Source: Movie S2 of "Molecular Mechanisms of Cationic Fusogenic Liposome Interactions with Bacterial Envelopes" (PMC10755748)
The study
The authors use fluorescence and super-resolution microscopy to study how positively charged liposomes, made of DOPE and DOTAP in a 1:1 mol ratio, interact with model membranes and with living Gram-negative and Gram-positive bacteria.

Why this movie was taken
It belongs to a set of recordings of single liposomes meeting single bacteria. Escherichia coli BL21 cells expressing cytoplasmic GFP were fixed in place on poly-L-lysine-coated glass, liposomes were added, and the cells were filmed by highly inclined light-sheet-type illumination (HILO). The liposomes carry the fluorescent lipid Rh-PE, which reports where liposomal lipid is. The file is a single greyscale panel, 22 by 16 pixels, 480 frames; it is presumably the Rh-PE channel, so the bacterium itself may not be visible. Scale bar 1 µm. The frame interval is not stated.

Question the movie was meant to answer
When a labelled liposome meets a bacterium, what happens over time to the position, spread and brightness of its lipid signal?

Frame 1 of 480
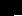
A liposome about to meet an E. coli BL21 cell would first encounter the outer membrane, whose outward face is lipopolysaccharide, with phosphates that make it strongly negative and are normally bridged by divalent cations. Beneath it lie the thin peptidoglycan wall and the inner membrane, rich in phosphatidylethanolamine with anionic phosphatidylglycerol and cardiolipin, which encloses the GFP-filled cytoplasm. The liposome's DOTAP supplies positive charge that should draw it to this surface, while the cone-shaped DOPE favours the sharply curved intermediates through which bilayers merge. Rh-PE reports only where liposomal lipid goes: a docked, intact vesicle should remain a compact spot, whereas lipid mixing should let the dye spread along the envelope and thin out. Spreading alone would not show that contents crossed both membranes, and fading could also mean bleaching or detachment.

At present no liposome is clearly attached. The field is almost dark, with only a few weak patches barely above background, which could be traces of lipid, leaked cell signal or noise. The bacterium is presumably present but cannot be outlined in this channel. The system therefore seems to be in its state before contact, giving a baseline for judging a liposome's arrival.

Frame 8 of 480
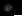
Liposomal lipid is now reaching the imaged region, but it does not stay, so this looks like diffusive encounter rather than docking. A broad Rh-PE signal fills one side of the field in frame 3, has almost vanished in frame 4, returns faintly in frame 5 and is gone in frame 6. A second haze, about half as bright in total, then builds by frame 8 roughly 0.9 µm away. One liposome bobbing in and out of the illuminated layer, or two separate ones, would explain this. The blur suggests a vesicle out of focus or moving during exposure, and is not evidence of lipid spreading in an envelope: fused lipid should not vanish and return within a few frames.

DOTAP's attraction to lipopolysaccharide is probably screened by salt beyond a few nanometres, so thermal motion must first bring the liposome almost into contact. Whether the frame 8 visitor has touched the cell cannot be told.

The faint patches I allowed might be lipid return unchanged in frame 6, so they are more likely fixed background or compression.

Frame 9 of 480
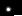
The liposome that was probably drifting in as haze in frame 8 has now come into the focal layer, and it may have been caught on a surface. Within one frame the diffuse Rh-PE signal is replaced, at almost the same place, by a compact, saturated spot roughly half a micrometre across, about what optical blur would make of a much smaller vesicle. The lipid is therefore still held together, as expected of an intact liposome, with no sign of it spreading along an envelope.

The likely holder is the bacterium, with DOTAP bound to lipopolysaccharide phosphates; poly-L-lysine-coated glass, itself positive, should attract the liposome less. But the cell is unseen, and one frame cannot separate docking from a brief pass through focus. The jump in brightness is best explained by focus and slower motion. Dequenching of Rh-PE on lipid mixing is possible, if the dye was dense enough to self-quench, but would need to be accompanied by spreading. Staying put in the coming frames would support docking.

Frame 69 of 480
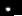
The liposome has stayed where it was caught, so this is stable binding rather than a brief pass through focus. Its Rh-PE signal remains a compact, bright spot at the same place throughout these 60 frames, whereas the earlier visitor was gone within a few. Small changes in its outline, and the slight central dip in frame 49, come and go at the limit of resolution and do not show a vesicle deforming or opening. Its total signal, judged largely from the unclipped flanks, holds steady to within a few per cent.

Many DOTAP headgroups probably hold it at once, each contact weak but together slow to release, if the surface is the unseen cell's lipopolysaccharide. Binding has not led to visible lipid spreading. Tightly packed, cation-bridged lipopolysaccharide, which is known to be closely confined in this membrane [PMC13043748], may resist the close bilayer contact that fusion needs. Lipid mixing confined to a patch below resolution remains possible, but a foreign phospholipid such as Rh-PE need not be as immobile as lipopolysaccharide.

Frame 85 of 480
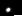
The liposome is still held at its binding site, and its lipid has neither spread nor left. The Rh-PE spot stays compact and bright throughout. Its centre wanders by under 0.1 µm, and its slanted outline in frames 80 and 85 is interrupted by a return towards the earlier shape in frame 82, so neither amounts to progressive movement or deformation.

Such confined jitter fits a vesicle held by enough contacts to stop it rolling or sliding along the surface, although slight rocking on its attachment, stage vibration and noise would all look alike here. The lack of any growing halo or tail argues against extensive lipid mixing with a fluid membrane so far. It does not exclude a stalled contact that restricts lipid flow. Open hemifusion would be expected to release dye from the outer leaflet, up to roughly half the total, and no fall of that size is seen.

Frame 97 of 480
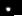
The liposome remains bound with its lipid held together, and takes no step toward visible fusion over these 12 frames. Its Rh-PE signal stays compact and saturated. The outline slants one way in frame 85, the other in frames 87 and 93, and is rounder in between, so it flickers about one site rather than showing the vesicle creeping or flattening. The faint fringe on one side in frames 93 to 97 is no larger than that flicker and is not evidence of lipid leaking into an envelope. Whether the vesicle keeps its contents cannot be told from a lipid dye.

Rhodamine-labelled phosphatidylethanolamine is known not to exchange passively between lipoprotein particles [PMC6784057], so electrostatic contact alone should leave it in the liposome, as seen here. Substantial transfer would need the bilayers to join, and that barrier is probably still uncrossed, although clipped brightness could hide a small loss. No second liposome visibly joins it, so nothing here suggests clustering at the site.

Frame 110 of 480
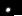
The liposome is still bound and its lipid still held together, rocking about its site without moving along it. The Rh-PE spot shifts by about 0.05 µm around frame 104 and stays there through frame 108, but by frame 109 it is back, and in frame 110 it sits off in a different direction. Moves of this size occur throughout the recording, from one frame to the next, so this is not a step to a new position.

If the motion belongs to the vesicle, some DOTAP contacts may release and reform while others keep hold, letting it rock on its attachment without detaching. Vibration would look the same, since no fixed object is visible for comparison.

The extra lipid signal on one side in frame 110 is no larger than the changes of outline in neighbouring frames, so it is more likely flicker than dye entering the envelope. The faint central dip also comes and goes within clipped brightness and does not show the vesicle opening. Lipid mixing remains undetected.

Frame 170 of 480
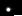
The liposome is still held at one site, and its lipid has not moved detectably into an envelope. The centre of the Rh-PE spot wanders back and forth by well under 0.1 µm, so rocking on a fixed attachment, stage vibration or noise explains it better than creeping. The side lobe of frame 110 is gone by frame 120, and the one-sided broadening in frames 140 and 150 has rounded up by frame 170. Dye that had entered a membrane would not be expected to gather back into the vesicle, so these are fluctuations and not spreading.

The total Rh-PE signal, including flanks that are not clipped, stays within a few per cent of its level after capture, so no large share of the dye has drained away. Strong binding and fusion thus remain separate steps here: DOTAP may keep the vesicle attached while the bilayers are held apart. A vesicle resting on glass or debris would look the same.

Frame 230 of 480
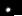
The liposome stays bound and its lipid stays together, so its residence on the site now spans over 220 frames without visible fusion. The Rh-PE spot shifts by less than 0.1 µm in frame 210 and is back by frame 220, and the slanted outline of frames 180, 190 and 230 is interrupted by other shapes, so the vesicle shows no lasting movement or flattening. A faint lobe beside it in frame 200 is mostly gone by frame 210. The weak patches there in frames 220 and 230 are no stronger than the background flicker, so they do not show dye entering an envelope.

BL21, as an E. coli B strain, is known to lack O-antigen, so any sugar barrier between the bilayers is short. Tight, cation-bridged packing of the lipopolysaccharide is probably the greater obstacle, if the vesicle is indeed on the cell. The total Rh-PE signal stays within about 4% of its early level, so bleaching and dye loss have both been slight; a small transfer could still be hidden.

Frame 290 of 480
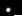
The liposome remains bound without visible fusion, now for about 280 frames. Its Rh-PE stays in one compact spot that wanders by less than 0.1 µm. A faint fringe on one side in frames 250, 270 and 290 is weaker or differently placed in frames 260 and 280, so it is flicker and not lipid steadily entering an envelope.

The missing halo is useful evidence here. In companion recordings from the same study, Rh-PE that leaves a bound liposome lights up the whole outline of a bacterium, to roughly a quarter or more of the brightness of the remaining spot. Around this liposome nothing above the dark background appears at any distance where such an outline should lie. Extensive mixing like that is therefore unlikely, unless this vesicle carries much less lipid or the dark display floor hides a dim envelope. A small leak, lipid trapped in a local patch, or a vesicle stuck to something other than the unseen cell all remain possible.

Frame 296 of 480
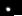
The liposome stays bound with its lipid held together, and nothing in these seven consecutive frames marks a step toward fusion. The Rh-PE spot remains compact, and its centre ends about 0.07 µm from where it began, within the earlier jitter. The weak fringe beside it is present in frames 290, 291, 293 and 295 but much weaker in 292, 294 and 296, so it cannot be a growing patch of transferred dye; lipid that had mixed into an envelope would not return to the vesicle from one frame to the next.

The outline also changes in almost every frame without building in one direction. When the signal grows on one flank it tends to fall on the opposite one, as it would if the whole spot were shifting, so part of this is probably real motion: thermal rocking of a tethered vesicle, nearly as fast as the frame interval. Vibration or compression could add to it. Attachment therefore looks steady, and the vesicle is probably held loosely enough to rock.

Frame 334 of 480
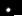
The liposome is still bound, about 325 frames after its arrival, and nothing over this interval marks a step toward fusion. Its Rh-PE remains one compact spot. A small side lobe in frames 302 and 315 is much weaker in frame 309 and gone as a distinct lobe by frame 321, so it is not dye advancing into an envelope. The total signal has drifted slowly down to about 8% below its level after capture, while the spot has become slightly narrower and nothing has brightened around it. Slight bleaching, a change of focus or a small loss of lipid would each fit; lipid spreading from the spot would be expected to widen it. The shift of about 0.07 µm in frame 334 is within the earlier jitter.

If the vesicle is on the unseen cell, one liposome's DOTAP may be enough to hold it but too little to displace the divalent cations bridging the lipopolysaccharide over a wide area. That is a guess: a stalled contact, or attachment to something else, would look the same.

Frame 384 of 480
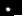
The liposome is still bound with its lipid held together, now about 375 frames after it arrived. Its Rh-PE signal reaches its lowest level near frame 340, about 8% below that after capture, and then begins to rise again. Lipid that had drained into an envelope would not be expected to return, so at least part of the dip is probably focus or illumination. The sideways broadening in frame 351 is gone by frame 359, and the slanted outline of frame 367 is lost by frame 376, so the vesicle shows no lasting deformation. The spot ends within the earlier jitter.

In single-vesicle work on other membranes, docked vesicles often wait a variable time before fusing, so this long hold does not show that the liposome cannot fuse. With the frame interval unknown, the wait cannot be put in seconds, and if the vesicle is not on the unseen cell it says nothing about the envelope's resistance.

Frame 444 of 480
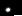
The liposome remains bound with its lipid held together, about 435 frames after arrival. In the sampled frames its Rh-PE spot keeps a similar slanted outline from frame 384 to 424, then sits about 0.06 µm away with the slant reversed in frames 434 and 444. Both shifts lie within the earlier jitter, and the later position also appears briefly near frame 420, so the vesicle is rocking about its site and not moving to a new one. The total signal climbs back to about 3% below its level after capture. The slow dip before this therefore does not mark lipid draining into an envelope. The weak side lobe of frames 394 to 414 is nearly gone by 424.

In cationic lipid-DNA and anionic-membrane work, DOTAP keeps DOPE in a bilayer until anionic partners neutralise its charge, freeing DOPE to form the curved structures that aid fusion. If this vesicle is on the unseen cell, its charge is probably neutralised only at a small contact patch, too little to trigger that change. That is a guess.

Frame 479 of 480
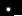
The liposome ends the recording still bound, about 470 frames after it was caught, with no visible step to fusion. Its Rh-PE spot stays compact and rocks by well under 0.1 µm about one site. The slight central dip in frames 450 and 467 lies within clipped brightness, and the fringe along one side in frame 479 resembles that in 456 after weakening in between, so neither shows lipid draining into an envelope. The total signal stands within about 4% of its level after capture.

Over the whole movie, lipid arrives by diffusion, is captured within about one frame, and then stays in place. That fits DOTAP holding the vesicle electrostatically while the bilayers fail to merge extensively, if the holder is the unseen cell. In a companion recording where an envelope did fill with Rh-PE, the bound spot lost over a quarter of its signal in about 240 frames; this one did not.

Rh-PE tracks lipid, so a vesicle that leaked its contents or stalled before lipid could flow would look the same. One liposome also cannot show how often binding leads to fusion.

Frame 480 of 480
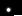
The liposome is still bound in the last frame, and its lipid shows no new step toward fusion. The Rh-PE spot shifts by roughly 0.07 µm, and its outline changes from slanted to more pointed. A single-frame change of this size matches the larger jumps seen since capture, so rocking on the attachment probably explains it, though vibration or noise could contribute. The fringe along one side in frame 479 has largely faded, which supports reading it as flicker, since dye mixed into an envelope would probably not withdraw within one frame. The slight central dip is like the earlier ones.

The movie shows that most of the lipid does not disperse beyond the optical blur. If the vesicle is on the unseen cell, a small merged patch could still hide within the spot. It would have to be closed off from the rest of the membrane, since companion recordings show transferred Rh-PE reaching all around a bacterium.

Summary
A cationic DOPE/DOTAP liposome should be drawn to negatively charged lipopolysaccharide on E. coli. Lipid mixing would then require the two bilayers to come close and merge, letting Rh-PE leave the vesicle. In this movie no liposome is attached at frame 1. Liposomal lipid appears as a diffuse haze in frame 3, almost vanishes in frame 4, returns faintly in frame 5 and is gone by frame 6, a brief encounter without capture. Another haze appears by frame 8, and in frame 9 the lipid is a compact spot, clipped at its centre: a liposome has settled on a surface. It is present in every later frame through frame 480, about 470 frames. Its centre rocks about one site with a spread of roughly 0.03 µm and never strays more than about 0.06 µm. Changes in outline and side lobes reverse, so none marks lasting deformation or lipid loss. The vesicle probably binds electrostatically through many DOTAP contacts. The bacterium is unseen and the frame interval unknown, so neither the binding partner nor the duration in seconds is established.

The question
Partly answered. Position: the liposomal lipid arrives between frames 8 and 9, then stays at one site (compare frames 85, 230, 334 and 480). Spread: it remains a spot about 0.35 µm wide, near the optical limit, with no extension along an envelope. Brightness: it rises abruptly on arrival; the total signal, much of it from unclipped flanks, then sags by about 8% near frame 340 and recovers to within about 4% of its starting level, so there is no sustained loss of dye. In companion recordings from the same study, Rh-PE leaving a bound liposome outlines the whole bacterium, and in one of them the spot loses over a quarter of its signal. Nothing like that happens here. The movie therefore shows stable binding with most lipid retained. It does not exclude a stalled contact, a closed-off merged patch, content leakage or a weak transfer below the dark display floor. Because the cell cannot be seen, it cannot establish that this behaviour occurs on the bacterial envelope.

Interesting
First, the liposome is caught within about one frame (8 to 9) and never visibly travels, yet it rocks several times more than the lipid spots that persist in the companion recordings after their lipid has spread. A vesicle held only by DOTAP contacts may be looser than one joined to the membrane. I am fairly sure of the capture, but not of the cause of the rocking, since vibration or compression may add to it. Tracking at different salt and DOTAP levels, with a fixed bead in view, would test it.

Second, one earlier haze leaves while a later liposome is caught. Capture may need close approach or a favourable surface patch, or the first may simply have stayed out of focus; both may even be one vesicle. Confidence is low. Three-dimensional tracking of many encounters, on cells and bare coated glass, would separate these.

Third, no second liposome or passing haze appears in any frame after frame 9. The bound vesicle might repel others or occupy a scarce binding patch, but few arrivals would explain this equally well. Confidence is low. Varying liposome concentration and adding a second colour after the first binds would test it.

